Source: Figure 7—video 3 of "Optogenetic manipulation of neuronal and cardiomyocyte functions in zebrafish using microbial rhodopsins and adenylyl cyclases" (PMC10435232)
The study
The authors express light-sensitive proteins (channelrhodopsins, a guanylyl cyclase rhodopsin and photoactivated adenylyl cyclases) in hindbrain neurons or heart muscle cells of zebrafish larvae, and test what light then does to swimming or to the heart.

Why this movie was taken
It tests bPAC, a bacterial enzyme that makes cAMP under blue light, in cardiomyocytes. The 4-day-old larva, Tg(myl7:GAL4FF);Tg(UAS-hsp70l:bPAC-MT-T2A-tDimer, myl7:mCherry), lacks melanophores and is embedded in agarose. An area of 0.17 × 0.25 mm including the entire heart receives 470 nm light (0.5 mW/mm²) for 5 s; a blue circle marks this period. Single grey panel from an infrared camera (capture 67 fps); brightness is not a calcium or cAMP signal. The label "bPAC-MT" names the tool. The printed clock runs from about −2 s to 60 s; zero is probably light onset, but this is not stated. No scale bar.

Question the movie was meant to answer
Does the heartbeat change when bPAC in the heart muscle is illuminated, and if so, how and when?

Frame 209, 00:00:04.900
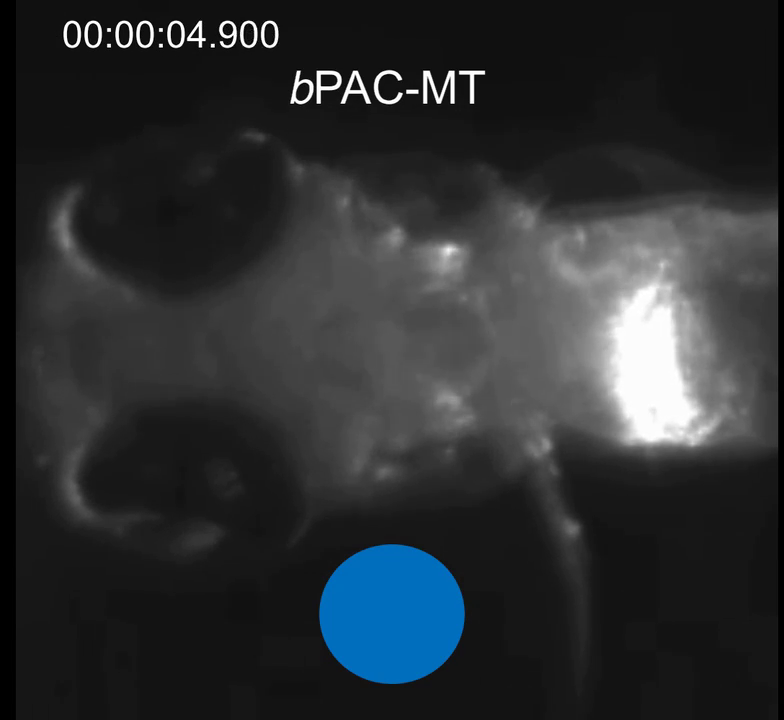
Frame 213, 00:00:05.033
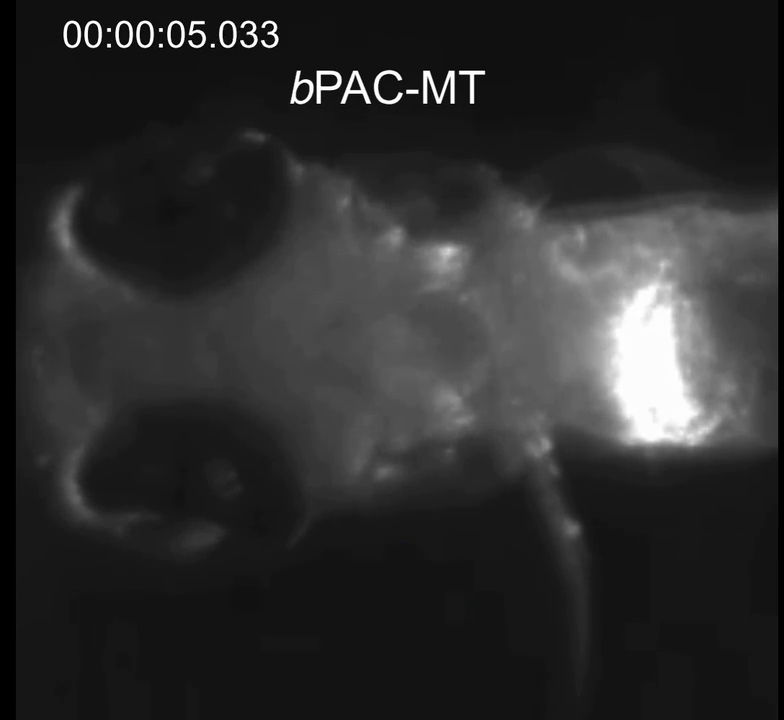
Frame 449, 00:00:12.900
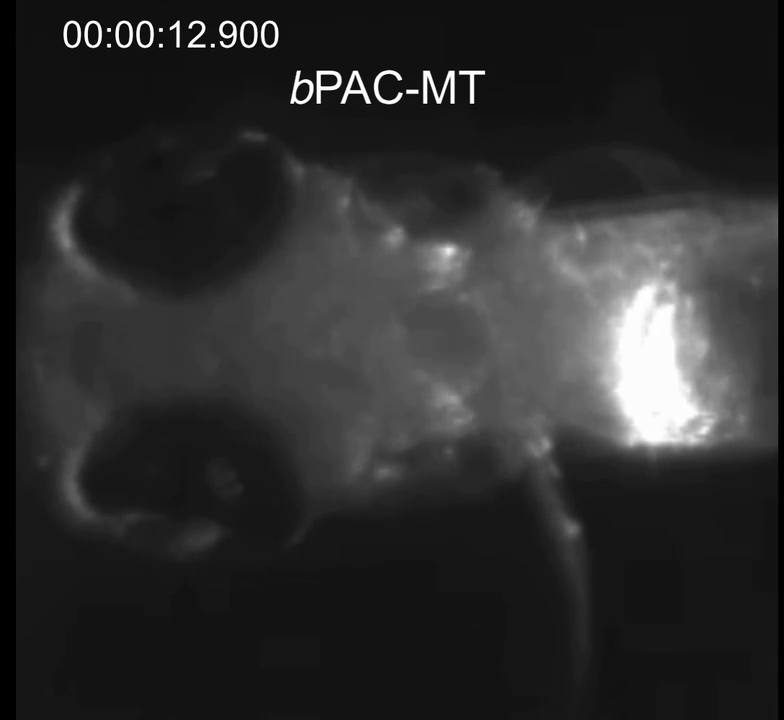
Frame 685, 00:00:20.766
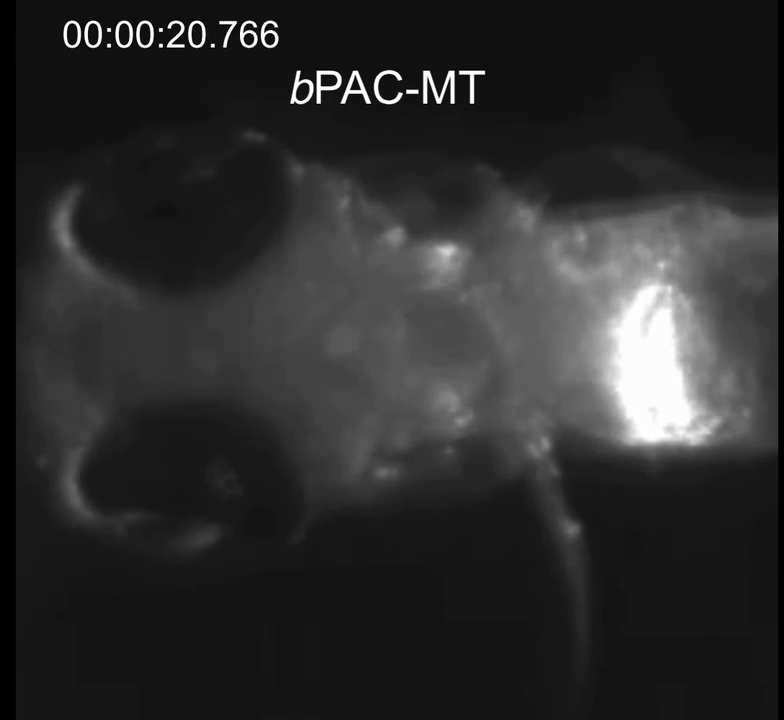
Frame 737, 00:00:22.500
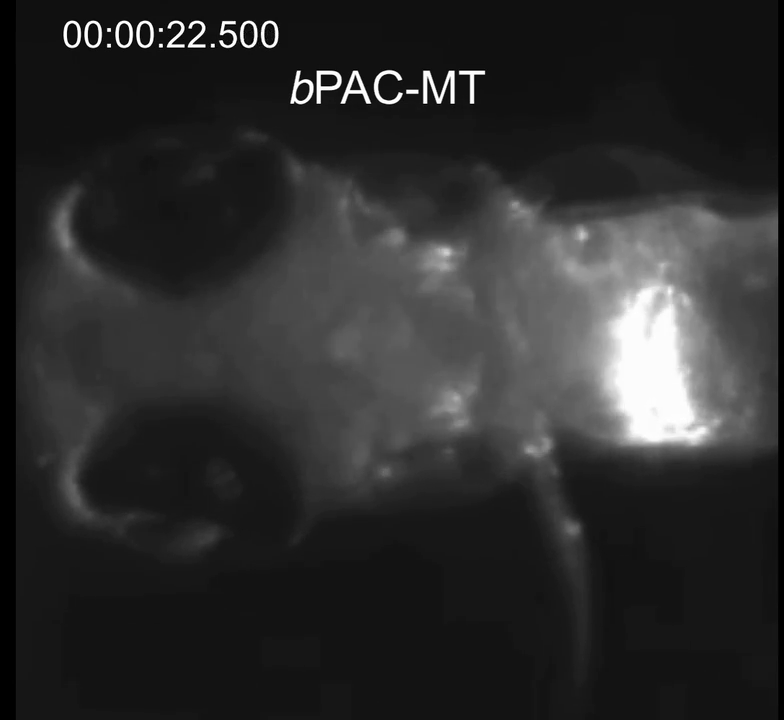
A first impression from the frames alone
The heart slows only after the light ends, then stops about 36 s later, with no acceleration. Shown: the rate is about 2.5 per second before and during the 5 s pulse. It is about 2.35 at 8–12 s, 2.1 at 15–20 s and 1.6 at 26–29 s, and no beat is seen from about 42 s to the end. The chamber stays broad and filled. Known: cAMP in pacemaker cells usually speeds the heart, and bPAC passes no current of its own. Inference: the response keeps growing after the enzyme should have mostly returned to its dark state, so a slow downstream step probably sets the arrest, such as PKA targets, a delayed potassium conductance, calcium-store depletion or substrate depletion. The movie asks whether the rhythm changes, so a change was sought, but its direction and its lag are not explained by the background.

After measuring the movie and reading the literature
Heart slows, then stops, after blue-light cAMP pulse
In one fish larva, a 5-second blue-light pulse on a cAMP-making enzyme in the heart muscle is followed by a smooth slowing of the heartbeat, with the last visible beat about 36 seconds after the light goes off; the paper already plots this as delayed slowing.

The test that would settle the cause is missing: no movie shows a sibling without bPAC under the same 5 s light, and Table 1 lists that control as not determined. What follows is one larva in one movie.

In it the heart really does slow and go quiet. It beats at 2.56 per second before light and in the first half of the pulse, 2.46 at 2.5–7.5 s, 2.31 at 10–12.5 s and 2.02 at 17.5–20 s, then 1.60 at 26–29 s and about 1.2 at 31–34 s. The spectrogram shows one unbroken falling line in the heart and none in the head or eye. Single beats follow, the clear last ones at about 35.0, 36.9 and 41.3 s. None is seen later. Added-back early beats are clear at 30% of their size, weak at 20% and missed at 15% or less, so small twitches remain possible. No acceleration was resolved. A drop of about 4% may begin before light-off, so 'only after the light' is not exact.

Some measurements cut against a simple reading. This heart starts slower than those in 3 of 3 other heart movies (2.9–3.8 per second). The larva twitches from about 15 s, and trunk, fin and eye move together at 22.5–25 s. Motion size falls overall but not steadily, so I do not claim that contraction weakens first.

The paper has the response already. Figure 7—figure supplement 2B is very probably this recording, matched by eye to spikes at 23–25 s and dips at 35 and 41 s. Panel C, for four larvae, falls to about 0.1 near 70 s and partly recovers by 100 s. It never reaches zero, so a full stop is not shown as the general response. The text calls it gradual bradycardia lasting minutes. What I add is small: a last-beat time, and that the tall late spikes in panel B are movement.

The direction is the interesting part. Light-made cAMP speeds rat heart cells carrying bPAC and mouse hearts carrying a Gs opsin, and isoproterenol speeds larval zebrafish hearts. Mechanism is untested. The authors suggest calcium entry through PKA. The first reader's slow downstream step is not required: a 50 ms bPAC pulse in neurons leaves a signal with a 10 s half-decay, and the paper's own cAMP record covers only 2 s. OaPAC hearts (n = 4) under 470 nm light did not slow, which makes light or heat alone unlikely. Verdict: real, already in the source paper, mechanism open.

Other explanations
The first two compete over mechanism if bPAC is the cause; the rest compete over the cause or over the silence.
1. Persistent cAMP/PKA raising calcium entry (authors' idea). For: motion size falls as rate falls. Against: no calcium or voltage data in this heart. About 40%.
2. A slow step outlasting cAMP (K+ conductance, store or ATP depletion; first reader). For: lag of tens of seconds, recovery in minutes. Against: cAMP was never followed here, and persistence alone may suffice. About 25%.
3. Light or heat without bPAC. For: bPAC control ND. Against: OaPAC hearts (n = 4) under 470 nm light did not slow. About 8%.
4. Reflex or general decline of the larva (vagal slowing, anaesthetic). For: low starting rate; twitches from about 15 s. Against: rate is already down by 7.5–12.5 s, before the twitches; paper's four larvae. About 10%.
5. Silence after 42 s is only beating too weak or too slow to see. For: beats below about 15% of early size would be missed; the four-larva average never reaches zero. Against: rate itself falls smoothly and the last beats are seconds apart. About 20% for the silence only.
6. Sampling alias: rejected; the ridge moves continuously and the paper's 67 fps camera gives a matching trace.

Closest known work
Nearest: PMC10435232 (source, opened): the same line, response and very probably the same recording. Left as new: only the last-beat time in this larva and that the 22.5–25 s spikes are movement; both are details.
PMC11423186 (opened, passages): bPAC in rat cardiomyocytes; blue light raised beating rate 14% over 20 min. Same enzyme, opposite direction, far weaker and longer light.
PMC6426906 (opened, passages): JellyOp/Gs in mouse heart; a 100 ms pulse speeds sinus rhythm from about 300 ms, maximum at 17.8 s. Same messenger, opposite direction.
PMC10969970 (opened, passages): isoproterenol raised heart rate in zebrafish larvae.
PMC10435233 (companion, opened, passages): Gi/o opsins stop the zebrafish heart; cAMP-lowering and GIRK route, so different.
PMC8522238 (opened, passages): bPAC kinetics in neurons, 10 s half-decay after a 50 ms pulse.

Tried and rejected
- AV or conduction block: regions keep the same rate to 29 s; the difference at 30–32 s (0.76 vs 1.44 Hz) rests on a few weak beats with one dropped near 31 s; not claimed.
- Weakening before slowing: motion size is not strictly falling and at 15–22 s is mixed with twitches; not claimed.
- Residual beating after 44 s: not found, within the limits of the injection test.
- Early acceleration: none resolved.
- Drift and brightness steps: none.
- A check returned no output; rerun lighter as a check. GtACR1: automatic box failed in a check, rerun with a fixed box in a check.

